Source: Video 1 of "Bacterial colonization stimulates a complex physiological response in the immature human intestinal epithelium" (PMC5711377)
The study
The authors grow human intestinal organoids (HIOs; epithelium plus mesenchyme) from the H9 human embryonic stem cell line as a model of immature human intestine. They microinject a non-pathogenic, non-motile human E. coli strain (ECOR2) into the organoid lumen and study how bacteria and host tissue interact.

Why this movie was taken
It is part of the basic description of the co-culture method. A single HIO embedded in Matrigel was microinjected with live E. coli constitutively expressing GFP (about 10^5 bacteria according to the text). Green reports the GFP-expressing bacteria; the organoid tissue carries no stated label. Single-panel epifluorescence view, stated as one image every 10 min over 18 h; no clock is printed, the exact delay between injection and first image is not given, and the file has more frames than that interval implies. Printed scale bar 50 µm. Representative of three independent experiments.

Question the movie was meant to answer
What happens to the GFP signal, in brightness and distribution, in an organoid over the hours after live bacteria are injected?

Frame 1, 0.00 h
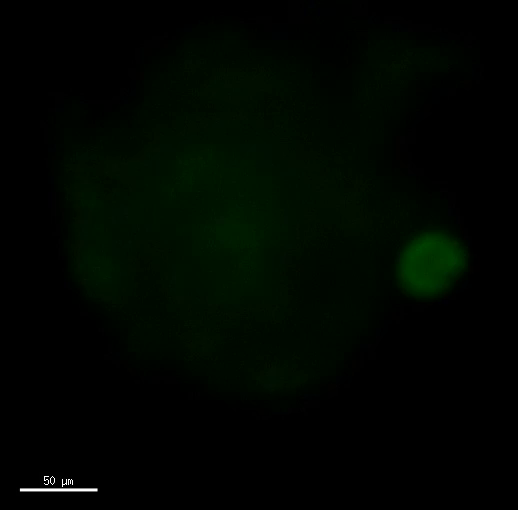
The human intestinal organoid is a closed miniature gut: a polarised epithelium, sealed by tight junctions, turns its apical face toward an internal lumen, and mesenchyme wraps the outside. Made from embryonic stem cells and never before colonised, it resembles immature intestine. The lumen can hold nutrients, shed cells and mucus, so injected E. coli could multiply there, while the epithelium should keep them in and may answer with antimicrobial peptides and mucus. Because ECOR2 is non-motile, it should spread mainly by growth and fluid mixing. Constitutive GFP makes total signal a rough gauge of living bacterial mass, although GFP needs oxygen to mature and the protein can outlast the cell that made it. The experiment asks whether the bacteria die out, persist, expand or escape.

At this start, little bacterial signal stands out. The organoid, a lobed body roughly 200–250 µm across, glows only faintly, with slightly brighter patches near its centre and along one flank; this is probably tissue autofluorescence mixed with blurred light from sparse bacteria, and single cells are not resolved. The brightest object is a compact sphere, about 40 µm wide, at the organoid's margin. It could be a pocket of injected bacteria, or autofluorescent dead cells or debris; whether it grows should help separate these.

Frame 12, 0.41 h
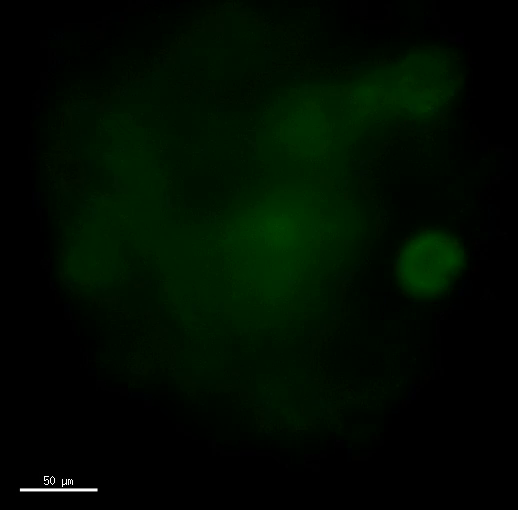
The bacterial signal inside the organoid is rising, most plausibly because injected E. coli are starting to multiply and filling connected pockets of the lumen, but growth alone is probably not the whole cause. Total signal about doubles by 0.41 h, a diffuse central pool nearly triples, and an arm reaching the margin rises still more, while darker tissue between them stays dim. E. coli in rich medium at body temperature can double in 20–30 minutes, so one doubling fits this interval and a tripling does not. Maturation of GFP already made, luminal fluid mixing, or lumen coming into focus probably adds the rest, although a clipped black level would exaggerate such ratios.

The organoid also changes shape, its lower edge moving outward by roughly 20–25 µm in two successive exposures. That is too fast for tissue growth and probably reflects settling, fluid redistribution or recovery after injection.

The marginal sphere keeps its size and does not brighten, which argues against a brighter lamp and makes it less likely to be a growing bacterial pocket; dead cells or debris now fit better.

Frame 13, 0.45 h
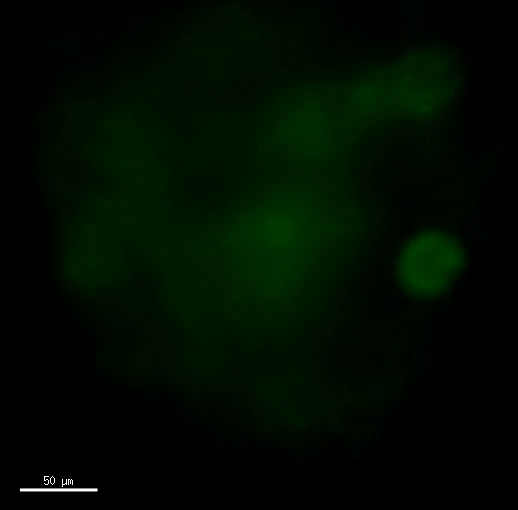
Nothing new can be said about the bacterial population or the organoid here, because this frame shows the same exposure as the one before it. The central pool, the arm to the margin and the dimmer flank are therefore identical apart from compression noise, and their stillness is no evidence for or against growth, movement or escape.

The system is really sampled once every six frames, about 81 times in all: 13 minutes apart on the labelled clock, or 10 minutes apart, for a record nearer 13.5 h, if the stated interval is right. E. coli dividing freely could gain roughly 25–55% between exposures, so changes between neighbouring exposures can carry biology, and changes within one cannot. No signal is seen beyond the organoid's edge, as expected if non-motile bacteria remain enclosed, though a few escaped cells would probably be too faint to detect.

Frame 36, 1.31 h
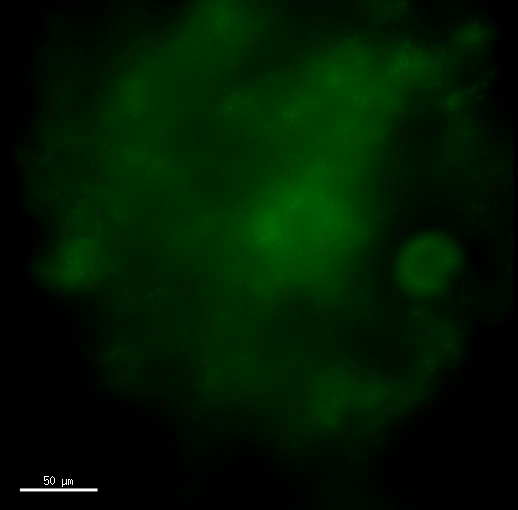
The E. coli population is probably expanding inside the organoid: GFP signal climbs in the central pool and in patches along the flank and the upper and lower edges, while the marginal sphere stays level, so a brighter lamp does not explain the gain. Both the pool and the whole organoid roughly double in about 50 minutes. The rise is nearly linear, adding almost the same amount at each of four successive exposures, whereas freely dividing cells should add more each time. Growth may already be restrained, or GFP maturation, tissue glow and focus may contribute; this is not a growth rate.

The broad rise suggests growth in several lumen pockets, with fluid mixing carrying these non-motile cells between them. The arm to the margin loses its smooth outline and breaks into finer patches, so movement or refocusing also plays a part.

The organoid's visible edge reaches 10 µm or more farther out, but its brightness profile hardly shifts, so this is mostly dim tissue becoming visible and not swelling. Faint glow now extends past the sphere, which therefore lies over or within the body rather than at its true margin. Small bright spots near the upper edge could be bacterial clusters or debris; escape is not shown.

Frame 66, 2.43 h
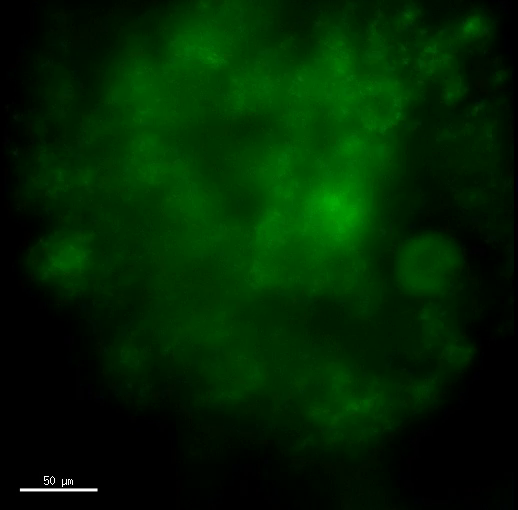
The E. coli population probably keeps expanding, now unevenly and at a falling rate. From about 1.7 h, the broad central pool gives rise to a compact GFP focus roughly 30 µm across on its side facing the sphere, and this brightens steadily to 2.43 h. Non-motile daughter cells stay near their parents, especially in mucus or a narrow lumen pocket, so local growth would produce such a focus; fluid or tissue movement gathering existing bacteria could contribute.

Patches along the upper tissue, far flank and lower edge also brighten and turn grainier. The sphere rises only as much as the glow around it, its own light above that glow not increasing, so the rise is not a lamp effect. The whole organoid gains about 45% in over an hour and the step from one exposure to the next halves, which is far less than unrestricted growth would give, although tissue glow and display scaling blur that comparison. Limited oxygen could slow both growth and GFP maturation.

The small spots at the upper margin persist and multiply, which favours bacterial clusters over inert debris. Whether they lie in peripheral lumen or outside the epithelium remains unresolved, and sharper focus could add to the graininess.

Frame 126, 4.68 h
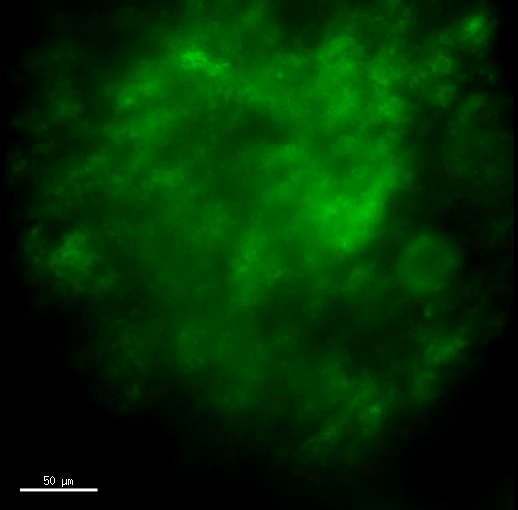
The E. coli population probably keeps growing, but now more by occupying space than by becoming denser at one point. Until about 3.6 h the compact GFP focus widens with little gain at its peak. It then brightens as a wedge roughly 50 µm across, extending along a sharp, nearly fixed border facing the sphere. Non-motile cells dividing in a lumen pocket would spread like this and pile against its wall, so the border may be epithelium holding them in, although the wall itself is unlabelled.

A patch in the upper tissue brightens late, mainly after 3.9 h, suggesting pockets grow on separate schedules. The sphere stays dim and unchanged. Two hours of free doubling should give a far larger gain, so oxygen, nutrients or host defences probably limit growth, with sharper focus adding texture.

The outermost upper spot barely changes while its neighbours rearrange into cell-sized rings, which weakens my earlier case for growing bacterial clusters there; host cells or debris remain possible.

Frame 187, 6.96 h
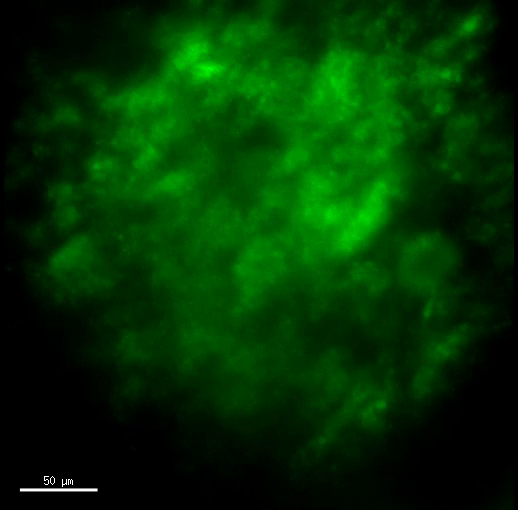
The E. coli population probably keeps growing slowly while the organoid begins to draw inward. Total signal gains only about 11% in this interval, and the dimmer lower half rises almost in proportion to the upper half, so the whole population shares the slow gain and the bright upper pockets merely add a little more. This again suggests restricted growth. The wedge near the sphere separates by 6.96 h into a bright band along the same border and a second focus behind it. Oxygen diffusing in through the wall could favour both division and GFP maturation in bacteria closest to it, although a tissue fold coming into focus could make a similar band.

The upper tissue and far flank move inward by about 4–6 µm while the sphere keeps its place, so this is tissue movement and not stage drift; mesenchymal contraction or loss of luminal fluid could cause it.

The far upper patch stays a streak, weakens near 5.8 h, then brightens and gains a second lobe above it, probably through growth combined with that movement. A dark gap between the bright regions persists, so bacteria do not visibly fill it; it may be host tissue or an uncolonised space. Small spots at the outer edge keep rearranging without showing escape.

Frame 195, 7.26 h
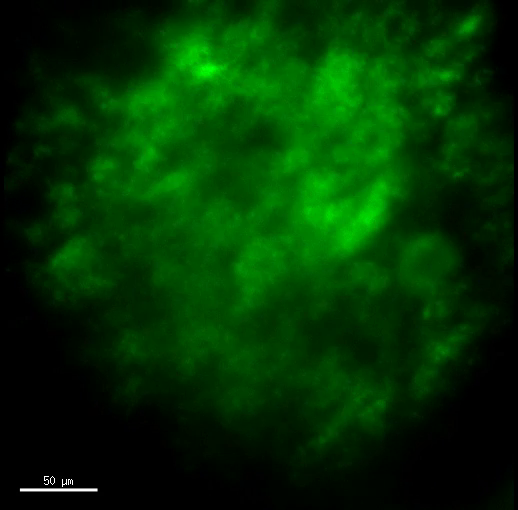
The E. coli population shows no clear net growth here: the main GFP-bright regions keep their positions and total signal rises by less than 1%. Only one new exposure separates the two views, 10–13 minutes, in which unrestricted cells could have gained roughly 25–55%. This fits the slow, restricted growth inferred earlier, but is too short to show that growth has stopped.

The organoid and its contents shift slightly in that step, as expected from the slow inward movement already under way. The dark cleft between the band and the focus behind it becomes clearer, the neighbouring upper patch fills out, and the far upper streak tightens. A thin epithelial fold between two bacteria-filled spaces could make such a cleft, but a slight focus shift could sharpen all these features together.

Near the upper margin, a dark-centred ring roughly 15–20 µm across becomes distinct, probably a rounded or vacuolated host cell, or a small cavity outlined by signal. The sphere keeps the brighter rim, dimmer centre and notch it has had since the first exposure, so a hollow cyst is as plausible as the solid debris I favoured.

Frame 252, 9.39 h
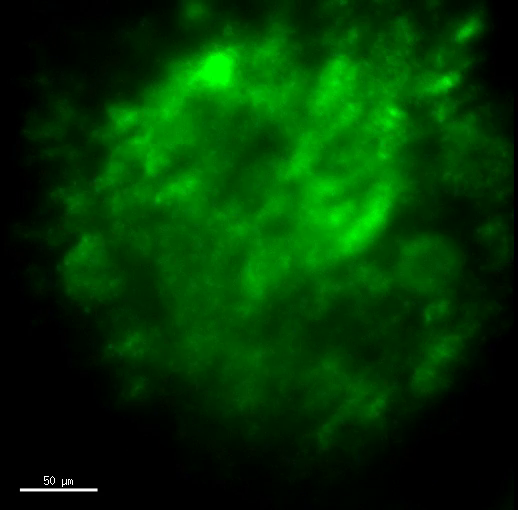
The E. coli are probably growing, or being gathered, mainly in one pocket while the population as a whole gains only about 5%. The far upper GFP streak starts to saturate the display at about 7.4–7.6 h, and between 7.60 and 7.82 h the area of very bright signal more than doubles from one exposure to the next. Division alone is too slow for that, so contraction around the pocket, incoming luminal contents or refocusing must contribute. By about 8.5 h it rounds into a compact mass about 20–25 µm across, as non-motile daughter cells packed in a small lumen recess or mucus would; saturation hides any further gain. The band near the sphere holds its border and brightens little, so the growth limits inferred earlier probably vary from pocket to pocket.

The organoid's far flank keeps drawing inward, its patches moving about 6–7 µm and its outer fringe dimming, faster than before while the sphere stays put. Mesenchymal contraction or fluid loss could do this; simple drift could not. The dark-centred ring near the upper margin is lost, while neighbouring spots brighten and elongate. A faint patch emerges beyond the upper mass, but without a visible wall it does not show escape.

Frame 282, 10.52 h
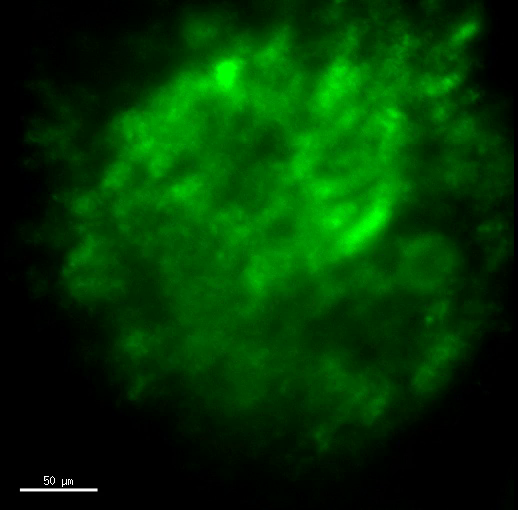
The E. coli population is redistributing more than expanding, total signal rising only about 1%. The upper GFP mass shrinks steadily through this interval, its saturated core narrowing from about 19 to 14 µm, losing its flank-side shoulder and moving roughly 7 µm toward the organoid's midline. The core stays saturated, so the loss of bacteria, if any, cannot be measured. Luminal flow or tissue squeezing could spread non-motile cells into neighbouring spaces, but local killing or the pocket turning out of focus would also shrink it. This weakens my earlier reading of the mass as simply a growing, packed colony.

The adjoining flank is carried inward at the same time, by about 4 µm. Its separate patches change shape and crowd together, and their gaps partly fill with diffuse signal, as compressed or shifting folds would produce; spreading bacteria could add to it. The band facing the sphere brightens modestly while keeping its border, so slow growth there remains plausible and general dimming is unlikely. The lower half changes little, and no clear escape is visible.

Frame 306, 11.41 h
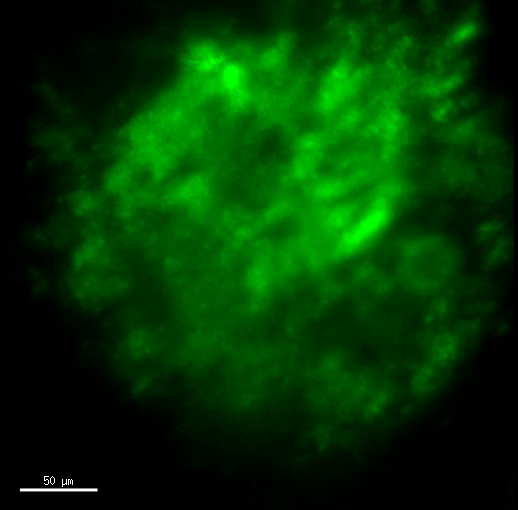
The E. coli are probably being moved into, or becoming visible in, a space beside the upper mass, more than multiplying there. The faint patch noted earlier beyond that mass strengthens by 10.96 h, then gains about 40% in the single next exposure, at 11.19 h, and a little more after that, becoming a grainy area roughly 25 µm across. Free division over the 10–13 minutes between exposures could at most produce a gain of that size, but total signal rises by only about 1% per exposure, so such fast growth in one spot alone is unlikely. Luminal contents squeezed out of the neighbouring pocket could explain the jump, as could tissue rotating into focus, which its new fine texture favours.

The upper mass stays saturated, shifts about 4 µm toward the midline and gains a short tail pointing inward. The adjoining flank draws in by a similar 3–4 µm as its patches merge further, so the organoid's slow contraction continues. The band facing the sphere barely changes, as does the sphere. The new patch lies near the organoid's edge, but without a visible epithelium it could be a peripheral recess or a leak.

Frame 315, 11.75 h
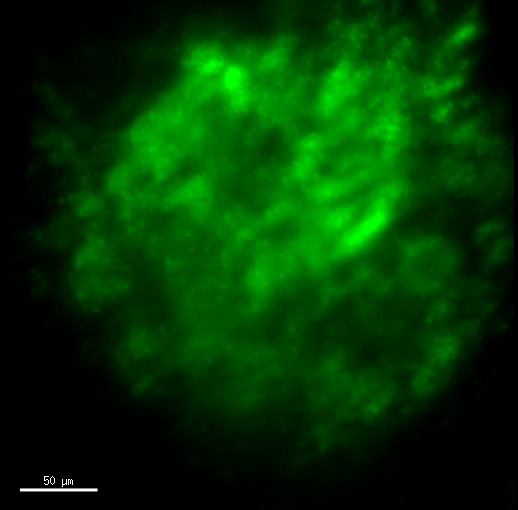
The E. coli population shows no clear net growth in this single new exposure, total signal being unchanged, although unrestricted cells could have gained roughly 25–55% in the 10–13 minutes it spans. The band facing the sphere, the flank patches and the dim lower half keep nearly the same brightness, which fits a population still held back by oxygen, nutrients or host defences. The upper mass remains saturated, so a gain there would be hidden.

The grainy patch beyond that mass keeps its new brightness and does not continue its earlier surge. A brief transfer of luminal contents or a step in tissue position explains this better than fast division, and the lack of further outward spread gives no support to a continuing leak.

The organoid's inward movement continues: the upper mass and the adjoining flank both shift by about 1 µm, which over so short a step is no slower than before. The dark central gap stays unfilled, as expected if host tissue occupies it or separates non-motile bacteria from it.

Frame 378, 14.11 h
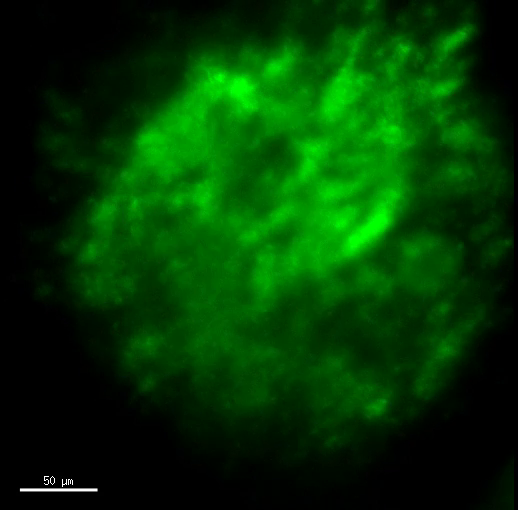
The organoid keeps contracting along its upper flank, carrying bacteria-filled tissue with it, while the E. coli population grows only slowly, total signal rising about 3%. The saturated upper mass moves about 8 µm inward and the flank about 5 µm, at roughly 2 µm/h, somewhat slower than around 9–11 h. The grainy patch beyond the mass follows it. Their joint movement favours tissue displacement over continued leakage, and because tissue near the sphere stays almost still, the organoid is being drawn together and not simply drifting. The flank's diffuse patches also become narrower and more strand-like, as compressed folds or refocused tissue could.

The band facing the sphere gradually widens and brightens behind its nearly fixed border, compatible with restricted growth against a wall; the sphere changes little. A small patch near the lower edge brightens after about 13 h, perhaps a late-growing pocket.

The upper tissue patch extends a thin outward streak, and neighbouring spots elongate in parallel; stretched mesenchyme or bacteria lining folds could do this. A very faint glow appears well beyond the organoid, too ill-defined to count as escape.

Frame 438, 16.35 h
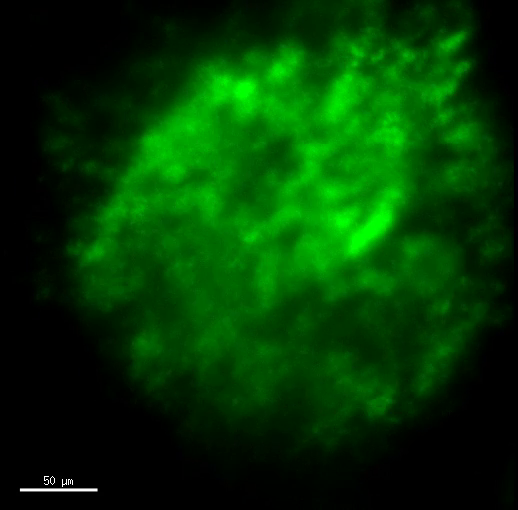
The E. coli population now shows little net growth, total signal rising less than 1%: a plateau most likely set by limited oxygen, nutrients or space, or by host defences, with any division roughly balanced by loss. Only the band facing the sphere clearly gains, its brightest part broadening behind the same border; because the display saturates there and in the upper mass, further increases could be hidden. The small patch near the lower edge holds its brightness until about 16 h and then fades slightly and spreads, which gives little support to continued growth there.

The organoid keeps drawing in slowly along its upper flank. The flank patches and the upper mass each move about 3 µm inward, some 1.5 µm/h, and the patches merge into a smoother margin, as slight contraction would produce.

The upper tissue's thin streak breaks up from about 15.2 h into a cluster of cell-sized specks, perhaps rearranging host cells or debris, or bacteria coming into focus. The faint glow beyond the organoid nearly disappears, so it gives no support to escape.

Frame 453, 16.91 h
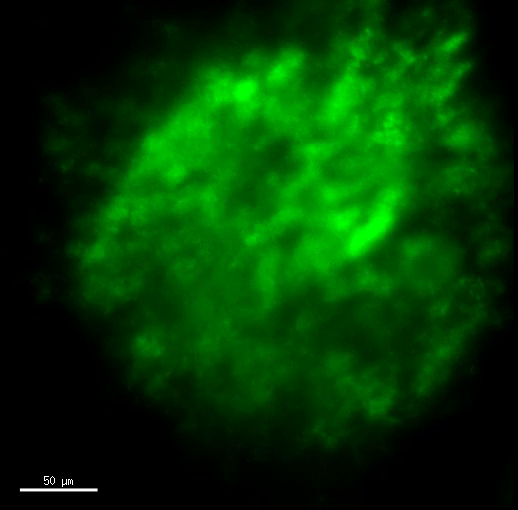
The E. coli population remains at a plateau. Over two new exposures, 20–27 minutes and time for about one doubling if growth were unrestricted, the band facing the sphere, the upper mass and the dim lower half show no clear gain. This supports limits on growth, or division balanced by loss, although saturation could still hide increases in the two brightest pockets.

The organoid's slow contraction continues too gradually to stand out: the upper mass and flank move less than about 1 µm, which over so short a time is much the same rate as before. The dark central gap remains unfilled. The upper tissue patch again narrows outward into the neighbouring specks, so the earlier break-up of its streak was probably shifting tissue or focus rather than lasting dispersal of bacteria.

Beyond the sphere, a faint dark-centred ring roughly 13 µm across appears late at the organoid's edge. Its size suits a rounded host cell or debris better than a single bacterium, and no escape is visible.

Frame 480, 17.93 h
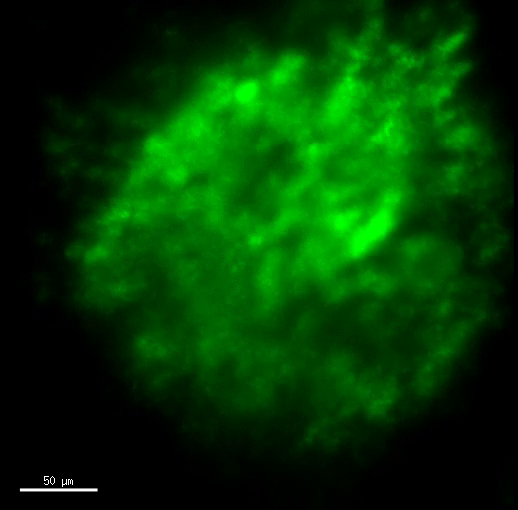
The E. coli population stays at its plateau through this last hour: total signal rises by less than 1%, and the band facing the sphere, the upper mass and the dim lower half hold nearly the same size and brightness, although unrestricted cells could have doubled about twice. Bacteria still fill the same pockets without visible collapse, so limited growth or division balanced by loss remains likely. Saturation and long-lived GFP mean neither slow gain nor recent death can be excluded.

The organoid still draws in slightly, the flank and upper mass moving about 2 µm toward the midline, so the contraction has slowed since mid-record but has not stopped. Along the adjoining flank, diffuse signal gradually separates into more distinct patches, and a small spot at the inner end of a central strand becomes rounder. Local rearrangement of bacteria, folds or focus explains this better than new growth, because total signal does not clearly rise.

The dark-centred ring beyond the sphere fades by about 17.5 h, so it was probably a drifting or refocused cell or debris. No clear escape is visible.

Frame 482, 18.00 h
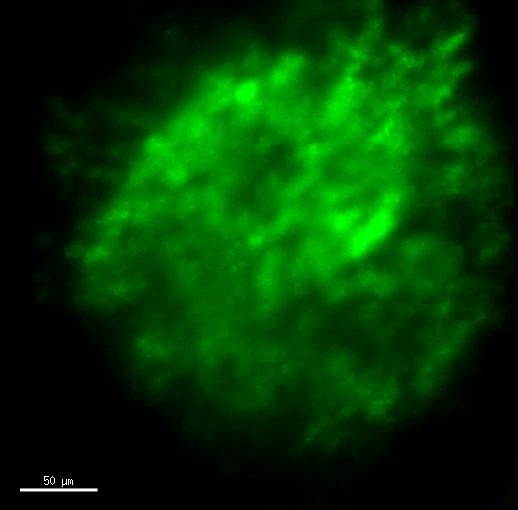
This frame shows the same exposure as the last one, so it says nothing about change in the E. coli population or the organoid: the band facing the sphere, the upper mass, the flank patches and the dim lower half are identical, and the plateau is neither supported nor weakened.

Over the record, GFP signal rises fastest in the first two labelled hours, then ever more slowly: half of the whole gain is reached by about 2 h, 90% by about 8 h, and it holds in the same pockets to the end. The bacteria therefore probably established themselves and multiplied, most visibly in the organoid's upper half, before growth became limited. The rise never accelerates as free division would, so GFP maturation and focus probably shaped its early part. Whether oxygen, nutrients, space or host defences set the limit cannot be read from GFP alone. Meanwhile the upper flank is drawn in by roughly 25–30 µm from 4 h onward, which reshapes the pockets. No clear escape is visible, which is compatible with an epithelium that still contains non-motile bacteria, although its junctions are unlabelled and a small leak could go unseen.

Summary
The human intestinal organoid is a closed, immature gut whose lumen can feed injected E. coli while its epithelium should hold them in. Because ECOR2 is non-motile, its cells should spread by growth, fluid mixing and tissue movement. Constitutive GFP roughly reports bacterial mass but can outlast the cells that made it.

At 0 h the organoid shows only a faint glow. GFP signal rises broadly and almost linearly for the first 1.5–2 h, most plausibly through bacterial growth helped by GFP maturation and refocusing, and then slows continuously: half of the gain is reached by about 2 h, 80% by 5 h and 90% by 8 h. Signal concentrates in pockets: a focus facing the sphere becomes a band along a nearly fixed border by about 7 h, and an upper mass begins to saturate the display at about 7.5 h. These gains are far below free doubling, so oxygen, nutrients, space or host defences probably limit growth. From about 4 h the upper tissue and far flank draw steadily inward, fastest around 7–11 h, and pockets rearrange, with abrupt local brightening near 7.7 and 11.2 h that is better explained by moving contents, tissue or focus than by division alone. Total signal rises only 2% after 14 h.

The system was sampled by about 81 exposures, each held for six frames. These are 13 minutes apart on the labelled clock; at the stated 10 minutes the record would span about 13.5 h, so all times and rates carry that uncertainty.

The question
GFP signal rises well above its starting level, about tenfold as displayed, goes from a diffuse glow to uneven bright pockets, and then persists to 18 h. The rise shows best between 0.00 and 2.43 h, the patchiness by 9.39 h, and the plateau between 14.11 and 18.00 h. The movie answers clearly for displayed signal, but only partly for bacterial number: single bacteria are not resolved, bright pockets saturate, and focus, tissue glow and GFP maturation contribute. In other HIOs carrying few GFP-labelled E. coli, mean fluorescence did not track visible bacteria because tissue and medium glow contributed (PMC8779378). The sphere stays level at first and later rises only with the glow around it, which argues against a lamp effect. Growth followed by restriction is the likeliest reading. Commensal E. coli elsewhere grow to high density in HIOs and stay confined to the lumen (PMC7343996); containment is compatible with these frames but unproven, because the epithelium is unlabelled.

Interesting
First, the rise decelerates early instead of accelerating, and neighbouring pockets brighten on different schedules while a central gap stays darker than its surroundings. Colonised HIOs are reported to lose luminal oxygen and deploy antimicrobial defences, and their nutrients may be limited (PMC7657587), so local oxygen, mucus or peptides could set separate growth limits. I am fairly sure of the deceleration and patchiness, not of their cause. Confocal imaging with an oxygen probe, epithelial and mucus labels, and a bacterial replication reporter, with counts of live bacteria, would test it.

Second, the upper mass moves about 25 µm inward between 9.39 and 18.00 h, while the band opposite moves only about 4–5 µm and the sphere less than 2 µm, so the organoid is being drawn together and not simply drifting. Movement is continuous and gradually slows from about 3 to 1.5–2 µm/h. HIO mesenchyme carries myofibroblast and smooth muscle markers (PMC7343996), so contraction is possible; fluid loss or rolling could also do this. I am sure of the movement and unsure of the mechanism, or of any link to the bacteria. Membrane-labelled organoids, with live, dead or mock injection, with and without a myosin inhibitor, would separate these.

Third, streaks and specks beyond the upper tissue become more prominent and align outward. They could be stretched mesenchyme, bacteria lining folds, or leakage; my confidence is low. Mesenchymal and junction labels, sectioning with bacterial staining, and culture of the surrounding medium would help distinguish these.

